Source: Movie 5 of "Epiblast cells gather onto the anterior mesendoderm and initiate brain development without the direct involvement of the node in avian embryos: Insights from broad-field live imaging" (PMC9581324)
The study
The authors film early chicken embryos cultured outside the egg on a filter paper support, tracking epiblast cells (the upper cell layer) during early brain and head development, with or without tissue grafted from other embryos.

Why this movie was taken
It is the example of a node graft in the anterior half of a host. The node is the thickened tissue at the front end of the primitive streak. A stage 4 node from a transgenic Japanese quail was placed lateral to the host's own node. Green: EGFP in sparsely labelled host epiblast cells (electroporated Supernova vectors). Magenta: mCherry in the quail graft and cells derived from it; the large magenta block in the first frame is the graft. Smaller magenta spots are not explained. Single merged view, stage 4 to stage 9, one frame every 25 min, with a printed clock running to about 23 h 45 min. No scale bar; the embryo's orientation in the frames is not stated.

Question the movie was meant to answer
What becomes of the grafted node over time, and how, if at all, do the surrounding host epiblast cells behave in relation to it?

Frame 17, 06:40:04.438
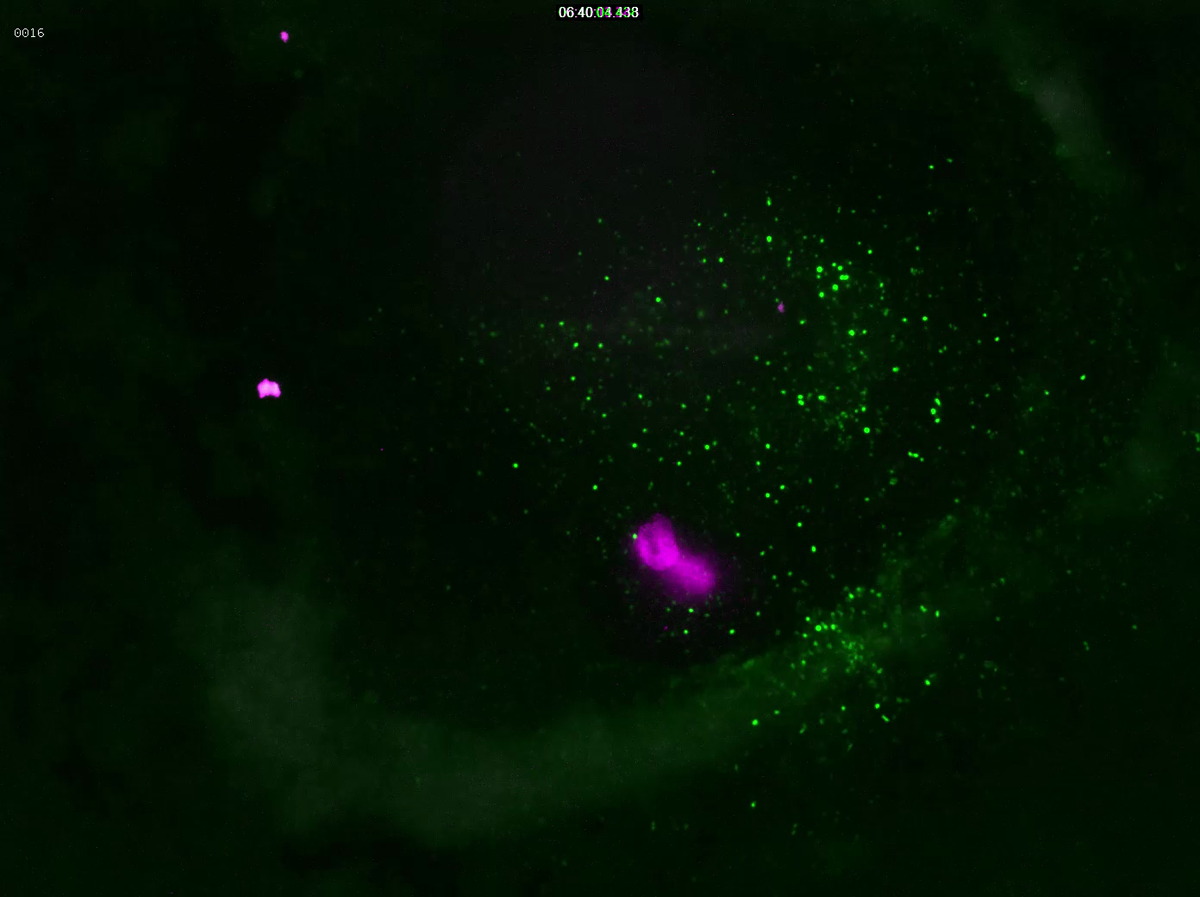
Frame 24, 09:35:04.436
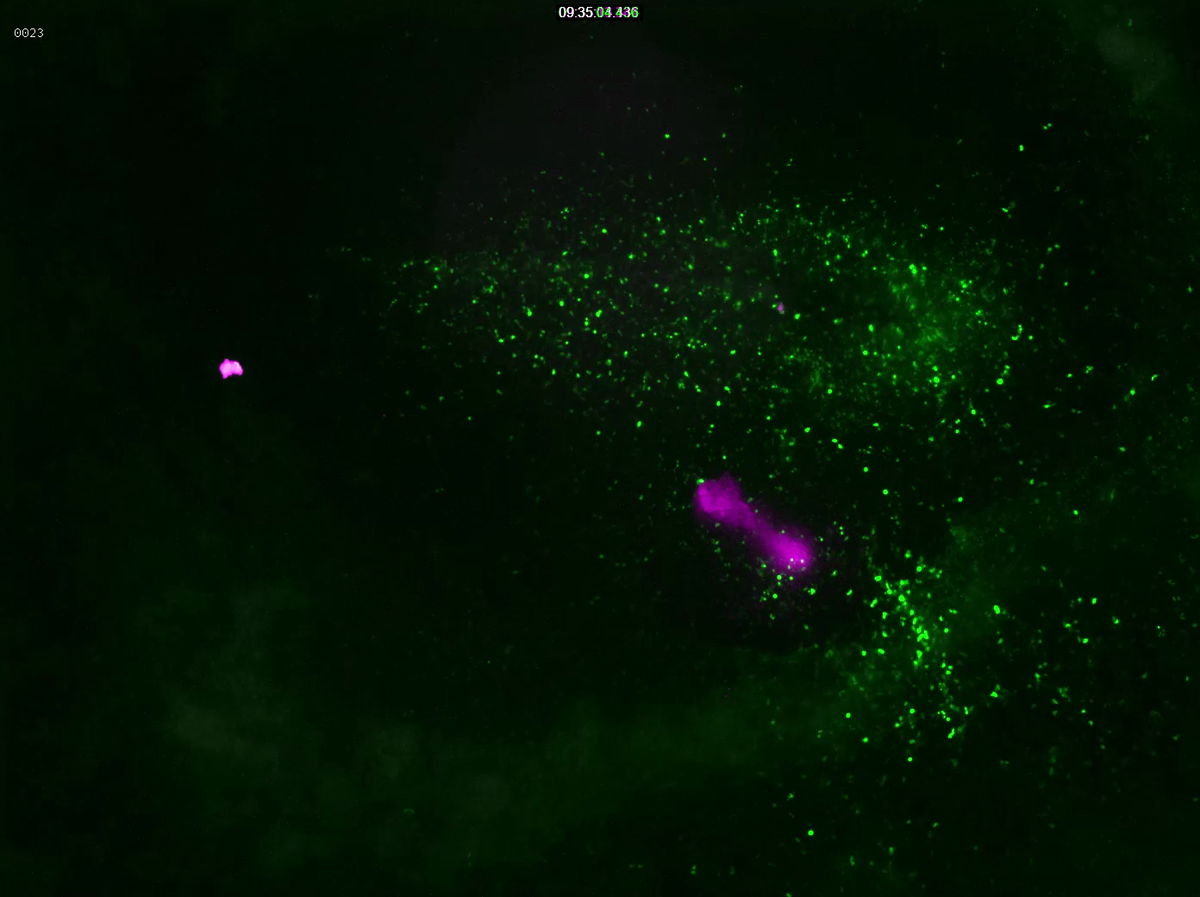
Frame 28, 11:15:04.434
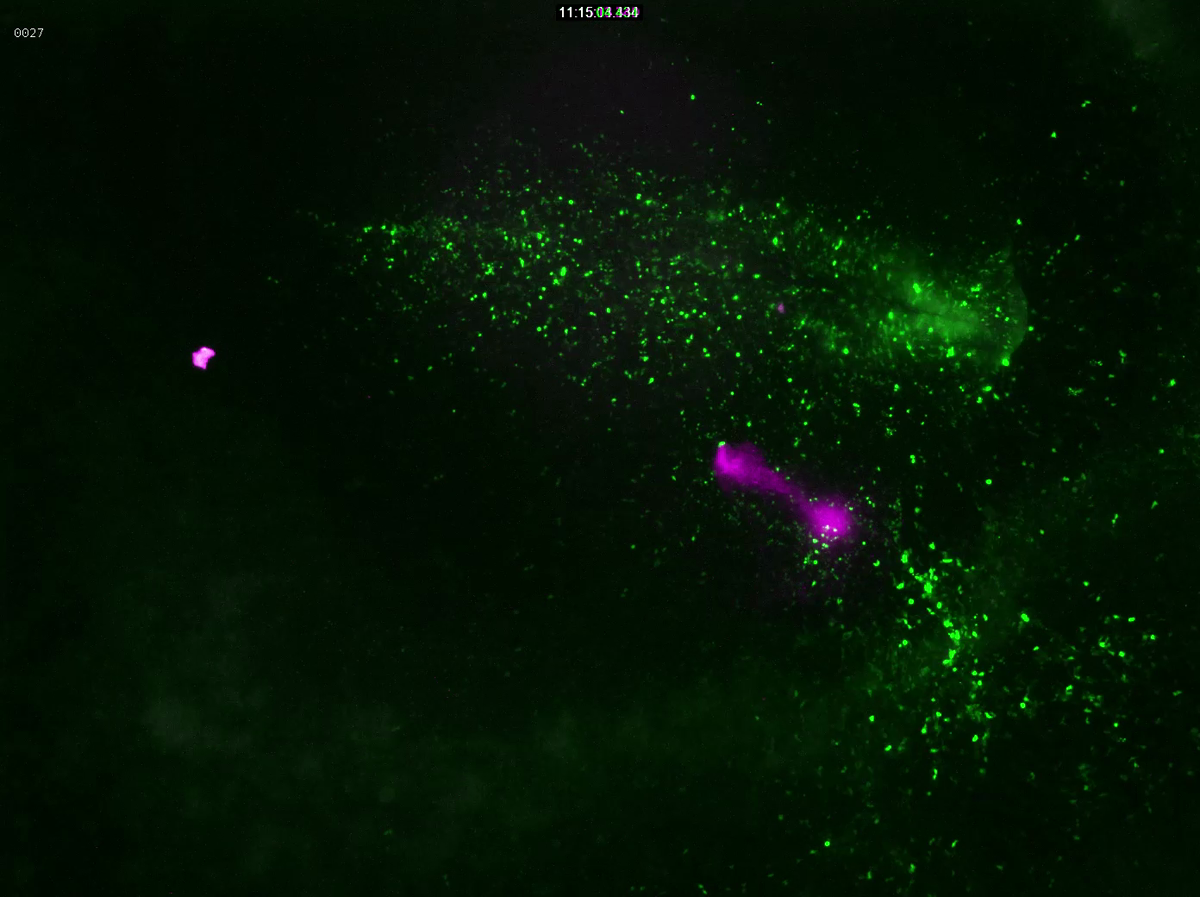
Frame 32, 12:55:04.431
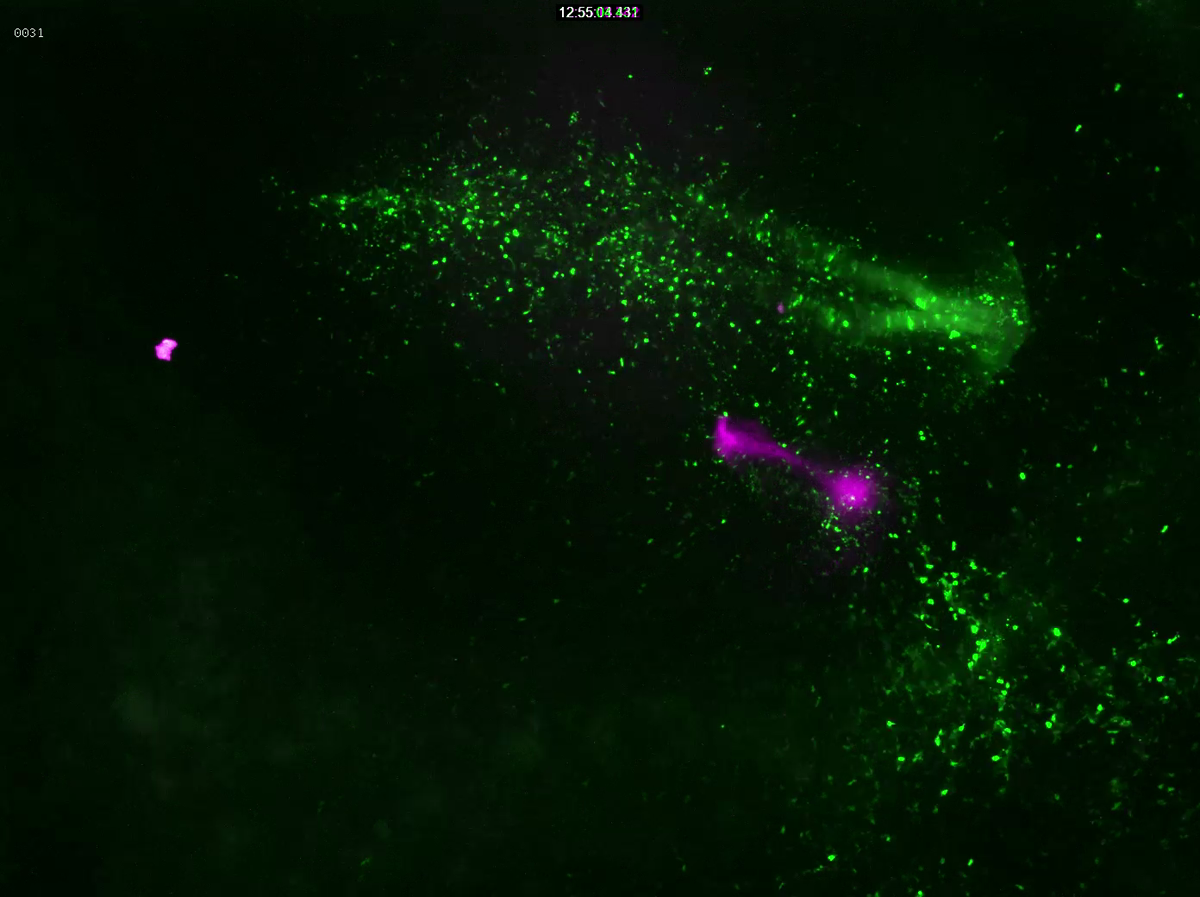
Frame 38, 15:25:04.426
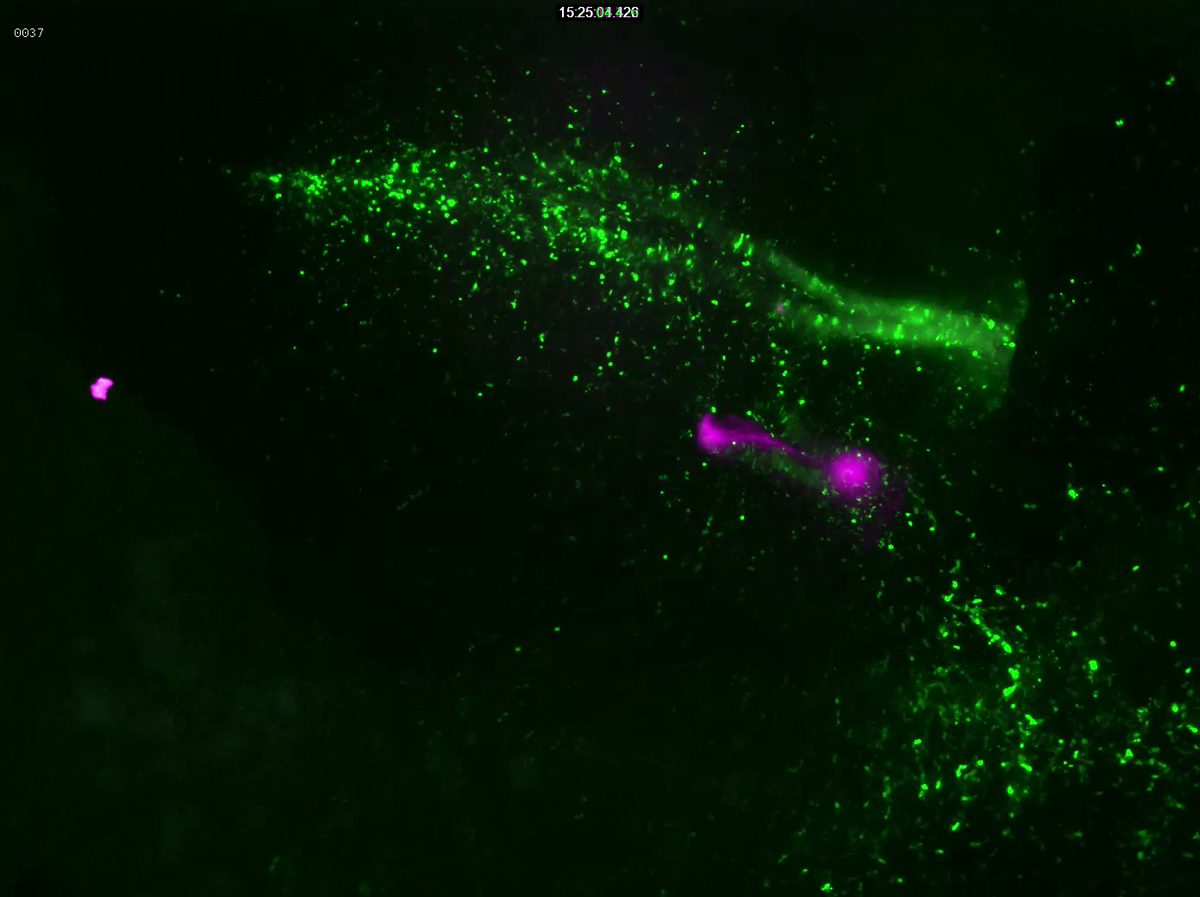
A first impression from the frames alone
Host gathering begins only after the graft has become a rod, and is one-sided. The graft heals in within the first hours, yet in my notes consistent sideways approach by EGFP cells appears only around 9 h 35 min, when the mCherry mass has already extended. Most border-facing cells then approach and axis-facing cells mainly hold their distance. Organizer signals could act from the start, so the delay suggests that maturation into axial mesendoderm, or its shape change, is needed, or that host epiblast must become responsive. The asymmetry may arise because the host axis draws the other flank away. Sparse early EGFP limits detection of earlier gathering.

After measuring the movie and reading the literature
Cells gather after the graft lengthens, both sides
In this one chick embryo the surrounding cells start closing in on the grafted quail node only about 8 to 10 hours after grafting, once it has stretched into a rod, and during the period in question they do so from both sides rather than one.

Two limits first. No movie here has an inert or blocked graft, so cause cannot be tested; and before about 5 h the border flank is almost unlabelled, so the first hours are unknown.

A stage 4 quail node was placed beside the host node. The first reader saw gathering only from about 9 h 35 min, mainly from the border side. In this one embryo the delay holds. The graft lengthens steadily: aspect ratio 1.3 at 3.3 h, 2.0 at 7.5 h, 3.0 at 9.2 h. I tracked host cells on both flanks and added the flank means, which removes common drift. The sum is negative at 5-7.5 h (20 host and 9 border cells) and clearly positive from the 7.9-10.4 h window (30 and 23 cells). The edge is not sharp: a brief shortening near 7 h comes and goes. Compared with other lateral places in the same embryo, the graft stands out fully only from about 10.8 h (0 of 35 places match; 2 of 35 at 9.2 h).

The one-sidedness is not as described. In frames 24-32, 64% of 39 host-facing and 76% of 33 border-facing cells approach, with equal medians; only 8% of host-facing cells hold their distance. Towards the end of that window border cells nearest the graft do move about twice as fast, and after 13 h they dominate. Earlier, at 5-7.5 h, border cells approach while host-facing cells recede: a common shift of the sheet past the graft that fades by 9 h. Why it shifts is untested.

Why the delay? The host midline already converges at 4-5 h, so the sheet as a whole is not unready. The deciding evidence is published: seven unextended node grafts gathered no cells, seven AME grafts did, and 4-5 h sooner. Maturation into AME is therefore the best account. My own tracking of Video6 went against a simple version: an already elongated AME graft showed no clear two-flank closing before about 8 h, and in 10 of 12 windows closed less than the node graft later did. Labels there are sparse and the graft is curved, so I do not set one embryo against seven, but rod shape alone seems insufficient.

The source paper states the delay for this very movie and draws gathering from both sides in Fig. 6B. Little is left: a flank-by-flank time course in one embryo that did not repeat in the one other movie.

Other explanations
1. Local epiblast must become responsive: about 25% as main cause. For: Video6 is also late in my measure; anterior host site A2 begins shortening only at about f15 and peaks f25-27. Against: earlier midline convergence; authors' 7 of 7 AME grafts.
2. Expansion of the area pellucida masks a weak early pull: about 30% as a contributor. For: lateral circles have median strain +5.9 %/h at f13 and +3.9 at f19, while the graft site is lower (+4.0 and 0.0) at both times. Against: 6 to 8 of 22-36 lateral circles were as low or lower at f13-f19 apart from f17 (3 of 29), so it is not distinctive. Needs an inert graft.
3. Late EGFP creates the delay: about 10% after 5 h (subsampling); untestable before 5 h.
4. Host axis pulls the other flank away: not needed in f24-32, where most host-facing cells approach; possible after about 13 h, though host-facing cells at 80-160 px still approach until f43.
5. Lateral flow unrelated to the graft: about 5% for f27-37 (0 of 33-38 comparison circles match; Video2), but 2 of 35-36 circles match at f23-25, so the exact onset is less secure.
6. Drift or splicing: unlikely; distances are relative to the graft.

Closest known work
PMC9017232 (Yoshihi 2022, Development; opened) is nearest; this movie is its Movie 6. Same: gAME elongates 4-10 h after grafting while epiblast converges; 7 unextended node grafts gathered no cells; 7 AME grafts gathered cells, 4-5 h earlier. Its Fig. S10 (timing) and Fig. S11 (tracks relative to axes) are described in the text but could not be opened here, so a flank comparison there cannot be excluded. Left as new: only the early sheet shift and the flank-by-flank time course in one embryo.
PMC9581324 (source review; opened): same claim; Fig. 6B draws two-sided gathering.
PMC13380968 (Neaverson and Steventon 2026; opened in part): cites the convergence; neural morphogenesis can occur without axial mesendoderm.
PMC3084772 (abstract in search only): at least 5 h of node exposure needed before BMP antagonists act; a signalling lag, not movement.

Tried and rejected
First tracker gave no output, replaced. Strain within 180 px dilutes the effect: not clearly negative until f27, so the onset depends on radius. Straight-axis strain in Video6 is unreliable because the graft curves: it shows shortening of -5 to -9 %/h after 12 h, whereas flank sums to a curved midline show none significant then; both lack early closing. Contralateral mirror site not used (sparse label); lateral circles and Video2 used instead. The Video6 comparison in a check reuses the means and errors of a check. A search for Fig. S10/S11 passages returned no match. Video1 and Video3 (no graft) and Video4 (surgery) not opened.

